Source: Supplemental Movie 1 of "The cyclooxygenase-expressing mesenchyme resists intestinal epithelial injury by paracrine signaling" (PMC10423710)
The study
The authors ask how factors secreted by intestinal mesenchymal stromal cells (MSCs) act on the intestinal epithelium, using mouse and human intestinal organoids in culture and mouse models.

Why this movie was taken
It belongs to the first experiment, in which organoids grown from mouse small intestinal crypts are given medium conditioned by mouse small intestinal MSCs (mMSC-CM). The organoids come from Apoa1-mCherry; Lgr5-EGFP mice. Red is Apoa1-mCherry, which marks enterocytes; green is Lgr5-EGFP, a marker of intestinal stem cells. The colours are overlaid on a grey image of the culture. There is a single panel with one labelled organoid; no untreated control is shown. The printed clock runs from 0 to 80 min, although the supplementary legend says 0 to 40 min. The exact moment of medium addition relative to 0 min and the frame interval are not stated. There is no scale bar in the frames shown.

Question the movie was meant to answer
Does the form of the organoid, or of its red and green regions, change over time in mMSC-CM, and if so how and where?

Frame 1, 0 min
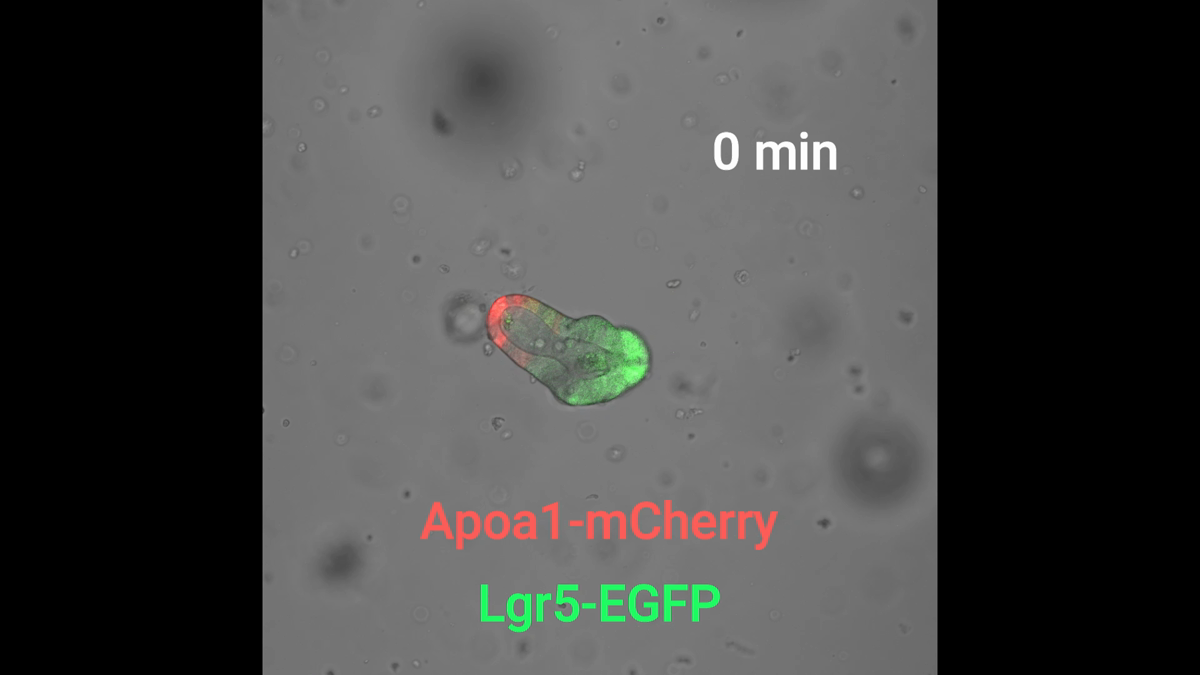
This is a small intestinal organoid, a closed, single-layered epithelium with apical surfaces facing a fluid-filled lumen and basal surfaces facing the culture. In the gut and in organoids, Lgr5 stem cells sit among Paneth cells in crypts. Their progeny divide, move away, lose Lgr5 and mature, many into absorptive enterocytes, which express Apoa1. Neighbouring stromal cells normally supply niche signals such as Wnts, R-spondins and prostaglandins; here, conditioned medium delivers their secreted factors without the cells.

At 0 min the organoid is already polarised. Apoa1-mCherry enterocytes cap one end, their wall about half as thick as the crypt's around an open lumen, while Lgr5-EGFP is strongest at the opposite, crypt-like end, where the epithelium is thick and the lumen narrows to a slit. Between them, weaker EGFP and patchy mCherry probably mark progenitors leaving the stem state, with EGFP persisting after Lgr5 expression falls. A shoulder on the flank and a second EGFP-rich bulge suggest early budding. Signal inside the lumen is probably shed cells or autofluorescent debris.

Over 80 min, cell turnover could remodel little; a large shape change would more likely reflect luminal fluid transport or actomyosin tension. Because the time of medium addition is unknown, this may not be an untreated baseline.

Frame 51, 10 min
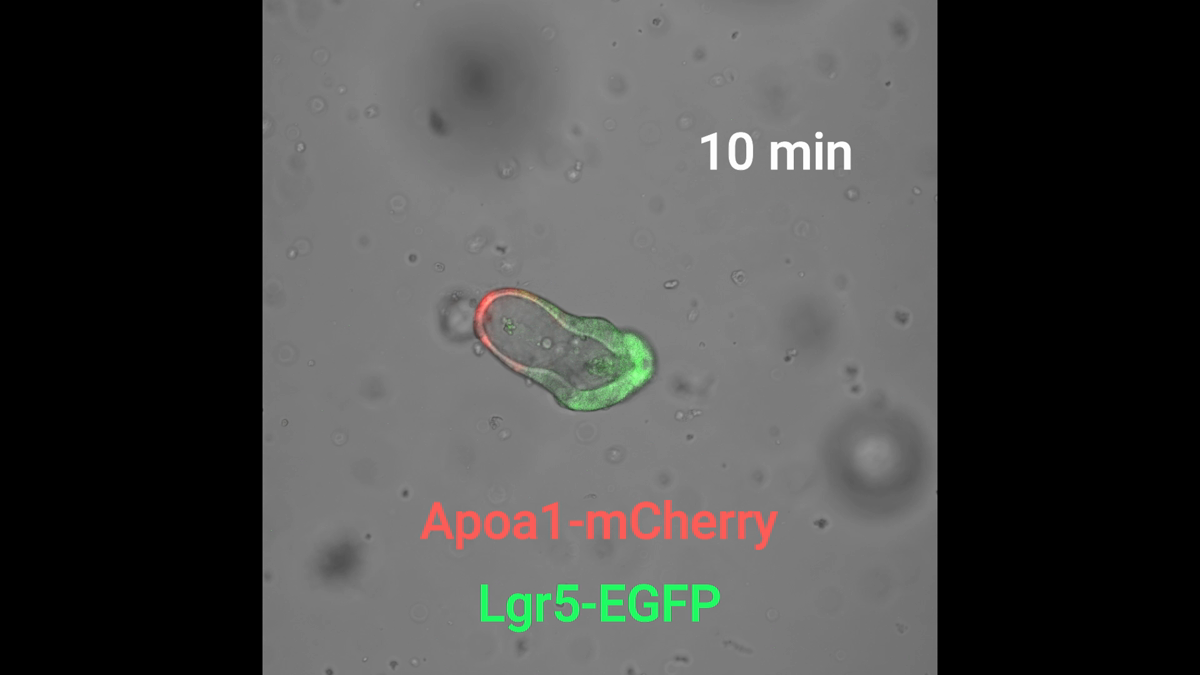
The organoid is swelling: its lumen fills with fluid and the epithelium stretches around it. The enterocyte lumen widens from the first 2 min and is about half as wide again by 10 min. The slit at the crypt-like end opens more slowly, mainly after about 4 min, and joins the main cavity. The outer outline grows less, by about a tenth in length and a fifth in width at the enterocyte end, because much of the new lumen comes from thinning of the wall.

The Apoa1-mCherry enterocytes yield most, going from a clear band to a rim about half as thick. The Lgr5-EGFP flanks thin by only about 15%, perhaps because their cells are more tightly packed or contractile. The reporter territories keep their order, so the same cells are changing shape, and minutes are too short for turnover.

The likely driver is chloride secretion into the lumen, with water following. In other intestinal organoids, cAMP opens CFTR and causes such swelling, and stromal prostaglandin E2 can raise cAMP; prostaglandin E2 alone inflates mouse intestinal organoids (PMC11999871). Relaxed wall tension could help, but lumen growth still needs fluid entry. Without a control, attributing this to mMSC-CM remains provisional.

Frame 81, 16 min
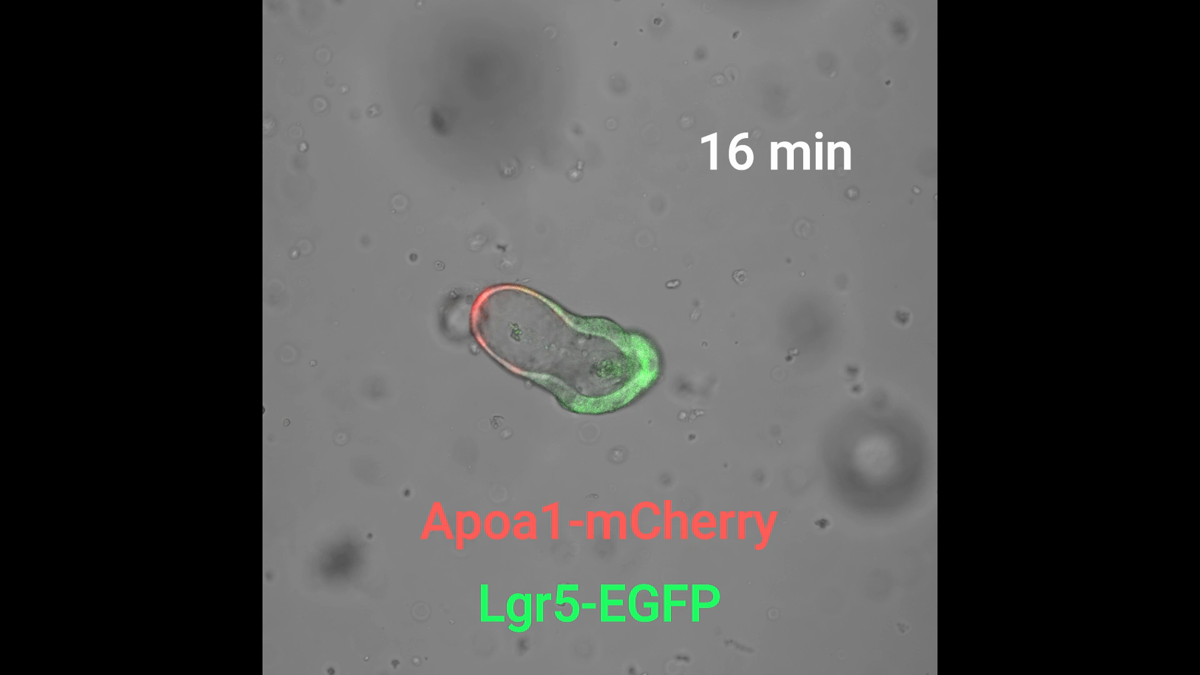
The organoid is still swelling steadily, and luminal pressure now opens the crypt as well as the enterocyte end. From 10 to 16 min the outline lengthens by about 6% and the enterocyte end widens by nearly a tenth, while its Apoa1-mCherry wall stretches to a finer rim. The Lgr5-EGFP flanks thin by about a sixth and the crypt cavity widens by about a third, proportionally more than the enterocyte lumen. The flanks are still about three times as thick as the enterocyte rim, so a step in wall thickness persists where the two territories meet.

One luminal pressure acts on both ends, and here the crypt is yielding rather than holding its shape. In other mouse organoids, inflation with prostaglandin E2 opens early, bulged crypts but not well-budded ones (PMC11999871), so this crypt probably behaves like an early bud. The gradual course, with no visible rupture or collapse, fits sustained net fluid entry. This need not be secretion alone: enterocytes in other mouse organoids absorb luminal sodium and water, so reduced absorption could contribute, and cAMP can also inhibit sodium uptake through NHE3.

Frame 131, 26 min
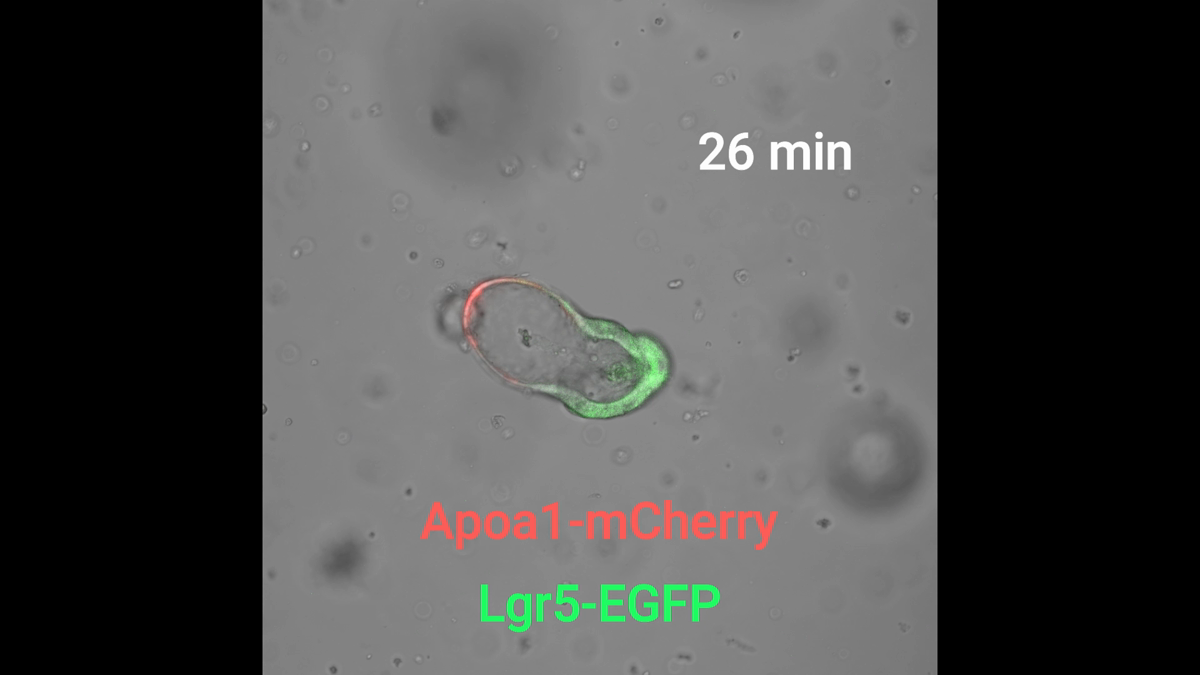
The organoid keeps taking on fluid, and the expansion becomes concentrated in the enterocyte end. From 16 to 26 min this compartment balloons, becoming about a quarter wider. The Lgr5-EGFP crypt goes on opening only until about 20 to 22 min, its cavity widening by roughly a tenth and its flanks thinning a little more, and then stops; its outer width barely changes. The two regions therefore separate more clearly into a bulb and a crypt, joined at a shoulder where the wall abruptly thickens.

This supports the idea that the regions differ in compliance under a shared luminal pressure: enterocytes go on flattening, while the crypt's columnar cells yield for a time and then hold, probably through apical actomyosin. In other mouse organoids, well-budded crypts also resist inflation (PMC11999871). The crypt does not flatten out here, and its side bulge persists.

Apoa1-mCherry dims along the thinnest flank. Stretching probably leaves less labelled cytoplasm in the optical plane, though defocus or bleaching could contribute; loss of enterocyte identity is unlikely within minutes. The smooth course still favours sustained net fluid entry, but cannot separate secretion from reduced absorption.

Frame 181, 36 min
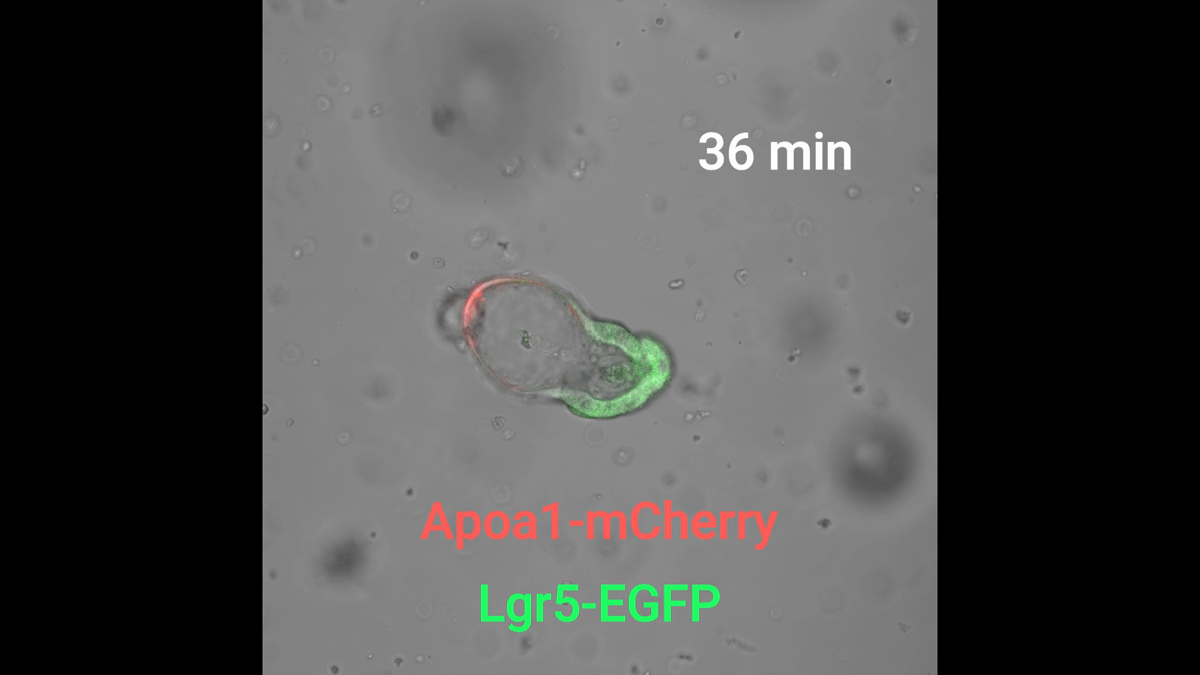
The organoid is now reshaping as well as inflating: the enterocyte end rounds up into a fuller bulb, while the crypt end appears to draw its lumen in. From 26 to 36 min, the thin enterocyte wall keeps bowing outward on both flanks and the bulb widens by almost a tenth. Over the same time the Lgr5-EGFP flanks gradually thicken inward by about a fifth, with little change in the crypt's outer outline. The crypt cavity narrows by about 15% and its junction with the bulb becomes a sharper neck.

This goes beyond a crypt that yields to pressure and then holds, since passive resistance does not explain rethickening. Stem-zone cells may be growing taller by apical actomyosin contraction, which would push luminal fluid into the more compliant bulb. Alternatively, the stretched bulb could be bending the wall at the neck and crowding the crypt cells. A modest tilt or focus shift could exaggerate the thickening, although a particle near the organoid stays sharp. If fluid is being displaced, bulb growth alone no longer measures net fluid entry. The reporter territories keep their places, so this still looks like cell-shape change rather than changing fate.

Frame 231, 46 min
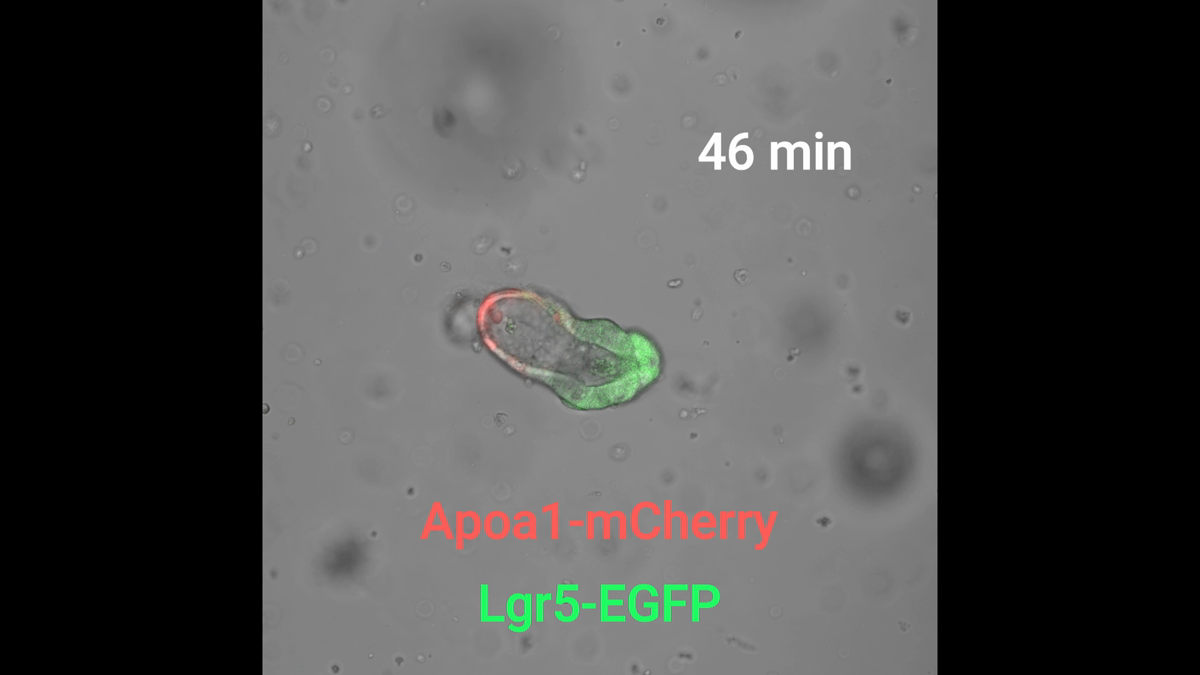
The organoid has switched from filling to emptying: the enterocyte bulb shrinks while the crypt cavity also narrows, so fluid must be leaving the lumen rather than just moving between compartments. The bulb holds its size until about 38 min, shrinks sharply through 42 min, almost pauses to 44 min, then drops again by 46 min, losing about a third of its width in all.

As it shrinks, the Apoa1-mCherry wall recoils into a thicker, brighter band, which supports stretching over bleaching or lost identity as the cause of the earlier dimming. The Lgr5-EGFP flanks also become taller, and the crypt cavity loses about a third of its width.

Such rapid, uneven loss suits leakage through strained junctions or a small breach, driven by elastic recoil and perhaps actomyosin contraction, better than absorption alone, although no breach is visible. My 36 min idea of crypt fluid being pushed into the bulb cannot explain this phase. A round mCherry body beside the enterocyte wall at 46 min could be a cell being shed.

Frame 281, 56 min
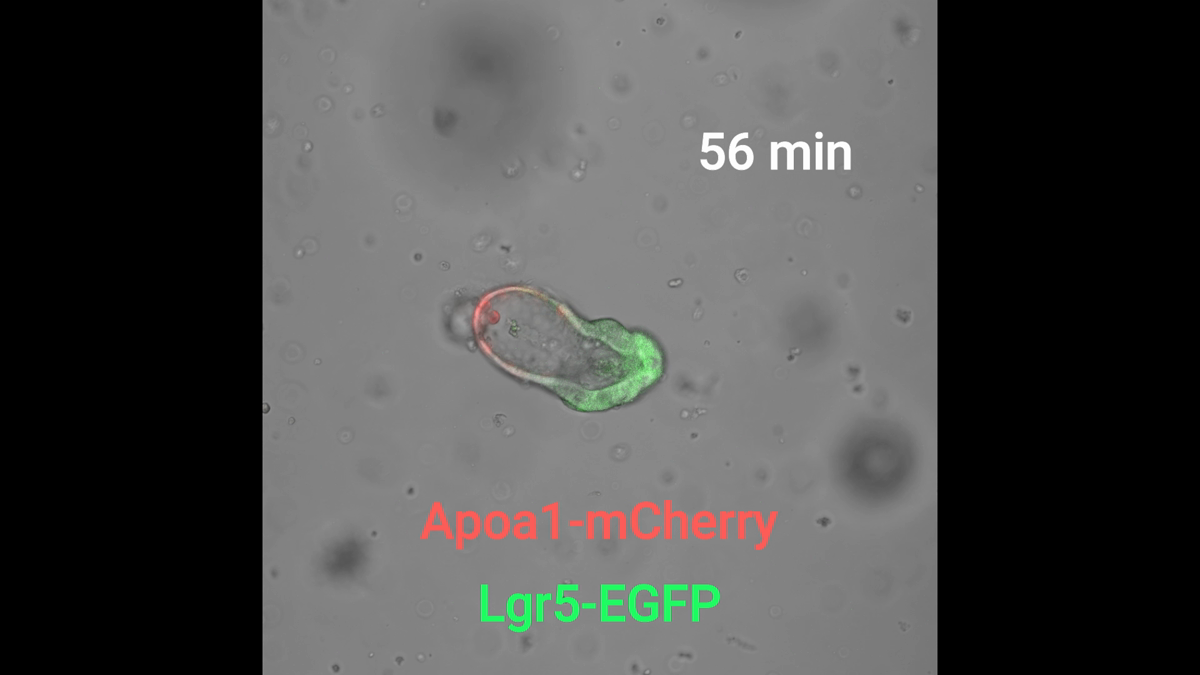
The organoid holds fluid again and is refilling: fluid is once more entering the lumen faster than it escapes. The bulb is already re-expanding 2 min after the 46 min low and grows steadily to 56 min, becoming about 14% wider, with a lumen about a quarter wider, much slower than the preceding collapse. The Apoa1-mCherry wall stretches into a finer, fainter rim, while the Lgr5-EGFP flanks thin slightly and the crypt cavity reopens by about 15%, with only a small change in the crypt's outer outline.

Slow filling, abrupt loss and prompt refilling favour a transient leak over lasting damage or a switch to absorption. Neighbouring cells probably closed any gap while net fluid entry continued, as in the inflation–collapse cycles of other fluid-filled epithelia. The crypt's rethickening is also at least partly reversible, which suggests elastic or contractile shape change.

The round mCherry body now sits more clearly inside the lumen, consistent with a shed enterocyte. Shedding could have opened the leak, but the frames do not show it leaving the wall.

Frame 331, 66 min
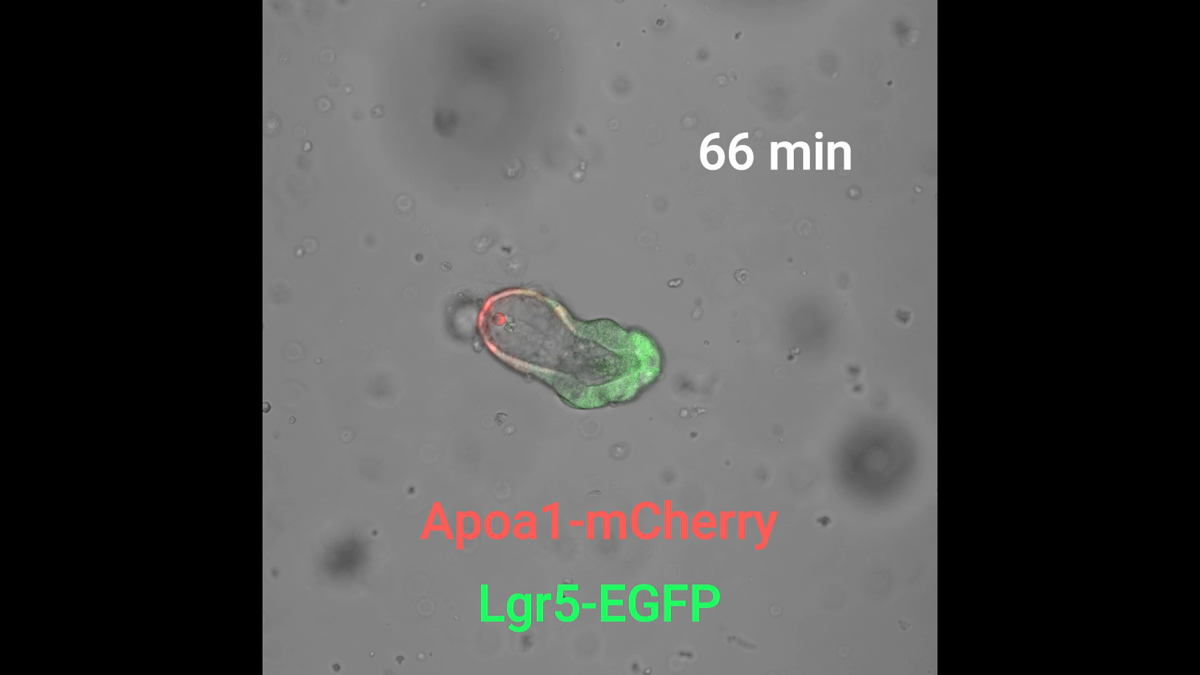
The organoid has completed a second fill-and-empty cycle: net fluid entry kept inflating it until about 64 min, then the lumen lost fluid within roughly 2 min. The enterocyte bulb widens slowly by about a tenth and its Apoa1-mCherry rim thins further. By 66 min the bulb has shrunk by about 15% in width, its lumen by about 20%, and the wall has recoiled into a thicker, brighter band. The Lgr5-EGFP flanks also thicken inward and the crypt cavity narrows by about a quarter, so fluid probably left the organoid rather than moving into the crypt.

This repetition supports a pressure-triggered leak: tension builds until junctions or a weak point open, pressure falls, and the gap can close. This collapse began when the bulb was still about 15% narrower than at its first peak, so the wall may yield more easily after the first leak. Sudden actomyosin contraction could help expel fluid. The mCherry body was already inside the lumen, so its shedding is unlikely to have triggered this second loss. No breach is visible.

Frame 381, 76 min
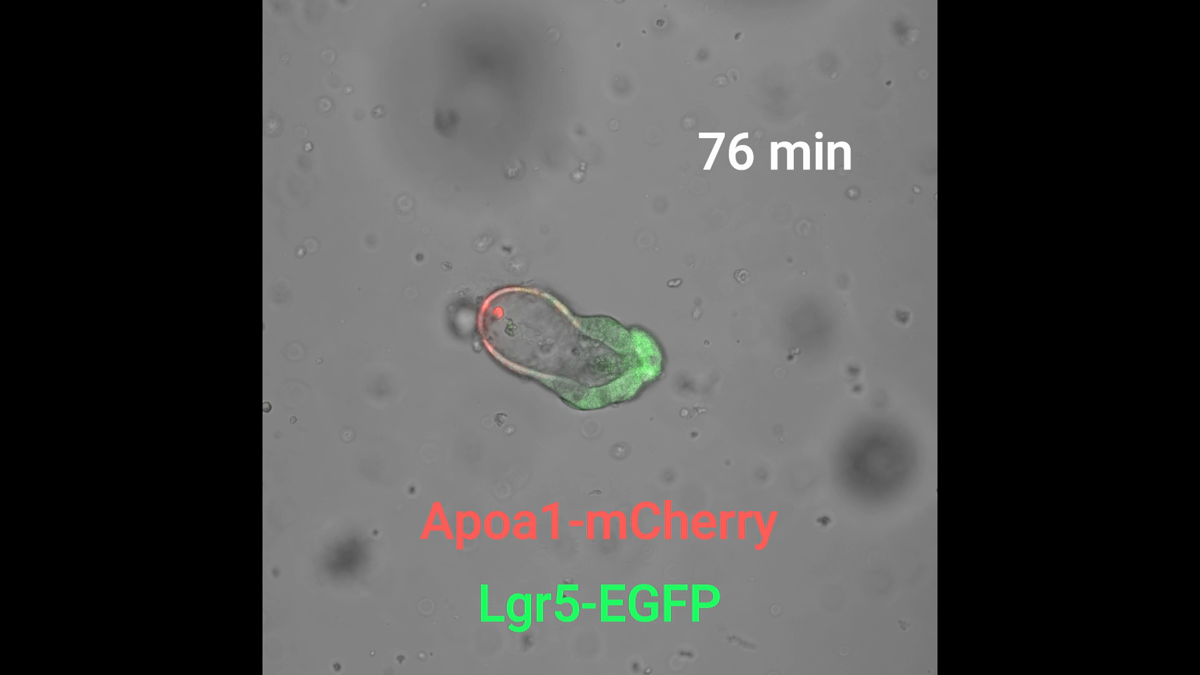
The organoid has begun a third filling phase, so its epithelium has regained enough of a seal to hold fluid, and net fluid entry continues after two losses. From 66 to 76 min the enterocyte bulb widens gradually by about 6%, and its lumen by about an eighth, with no further drop. The Apoa1-mCherry wall stretches back into a finer rim, and the slack, kinked flank near the neck straightens, as expected when luminal pressure takes up wall tension.

The Lgr5-EGFP crypt takes part less. Its flanks stay thick; the cavity reopens by roughly a seventh next to the neck but hardly at all toward the tip, so most of the new fluid again goes into the compliant enterocyte end.

Slow filling after each rapid loss still favours a reversible leak over permanent damage, with net fluid entry probably sustained throughout. The reporter territories keep their order, so the cycles are changing cell shape rather than identity. Whether mMSC-CM drives the fluid entry, or such cycling also occurs without it, cannot be judged without a control.

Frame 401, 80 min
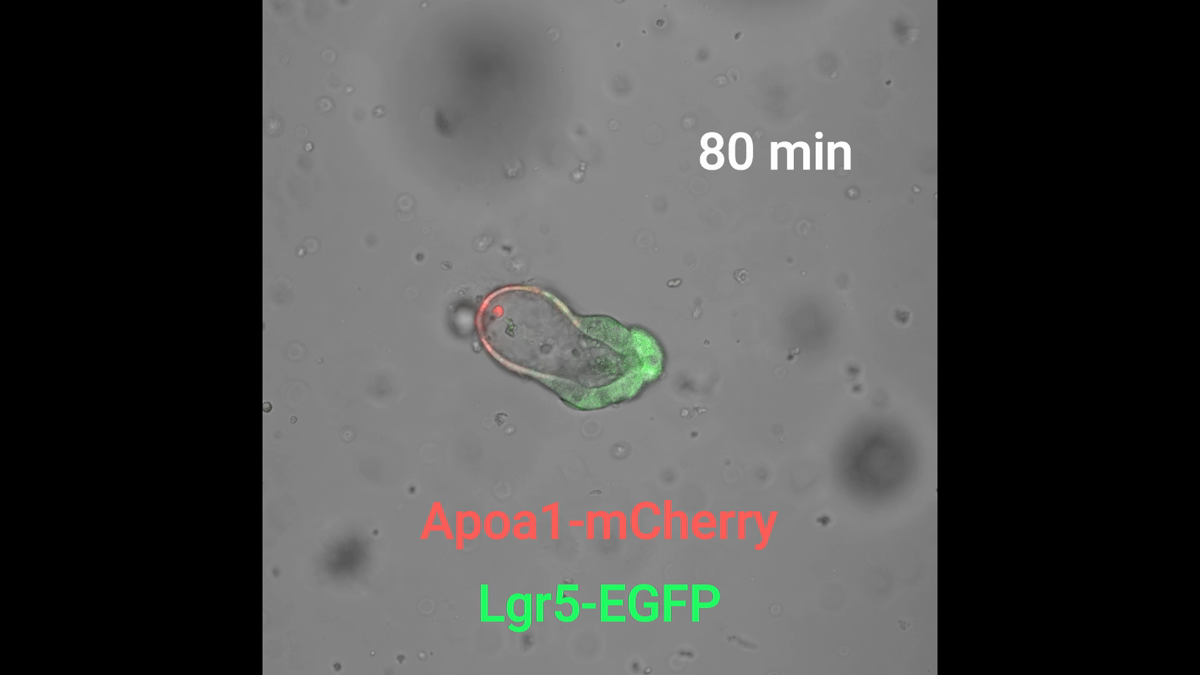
The organoid is still in its third filling phase, with net fluid entry continuing slowly and no new loss before the recording ends. From 76 to 80 min the enterocyte bulb expands by only about 3%, bowing slightly outward at its cap, while its Apoa1-mCherry wall stays stretched and thin. The Lgr5-EGFP crypt keeps its thick flanks and narrow cavity, which opens at most slightly.

This small, smooth gain extends the slow-fill pattern and shows that the epithelium still holds fluid after two losses. The new volume again goes mainly into the flattened enterocytes, probably because the crypt wall is stiffer or more contractile.

Across the movie, the form changes mainly by cycles of luminal filling and rapid emptying, while the reporter territories keep their order. That fits fluid transport and wall mechanics rather than differentiation, but the role of mMSC-CM still needs an untreated control.

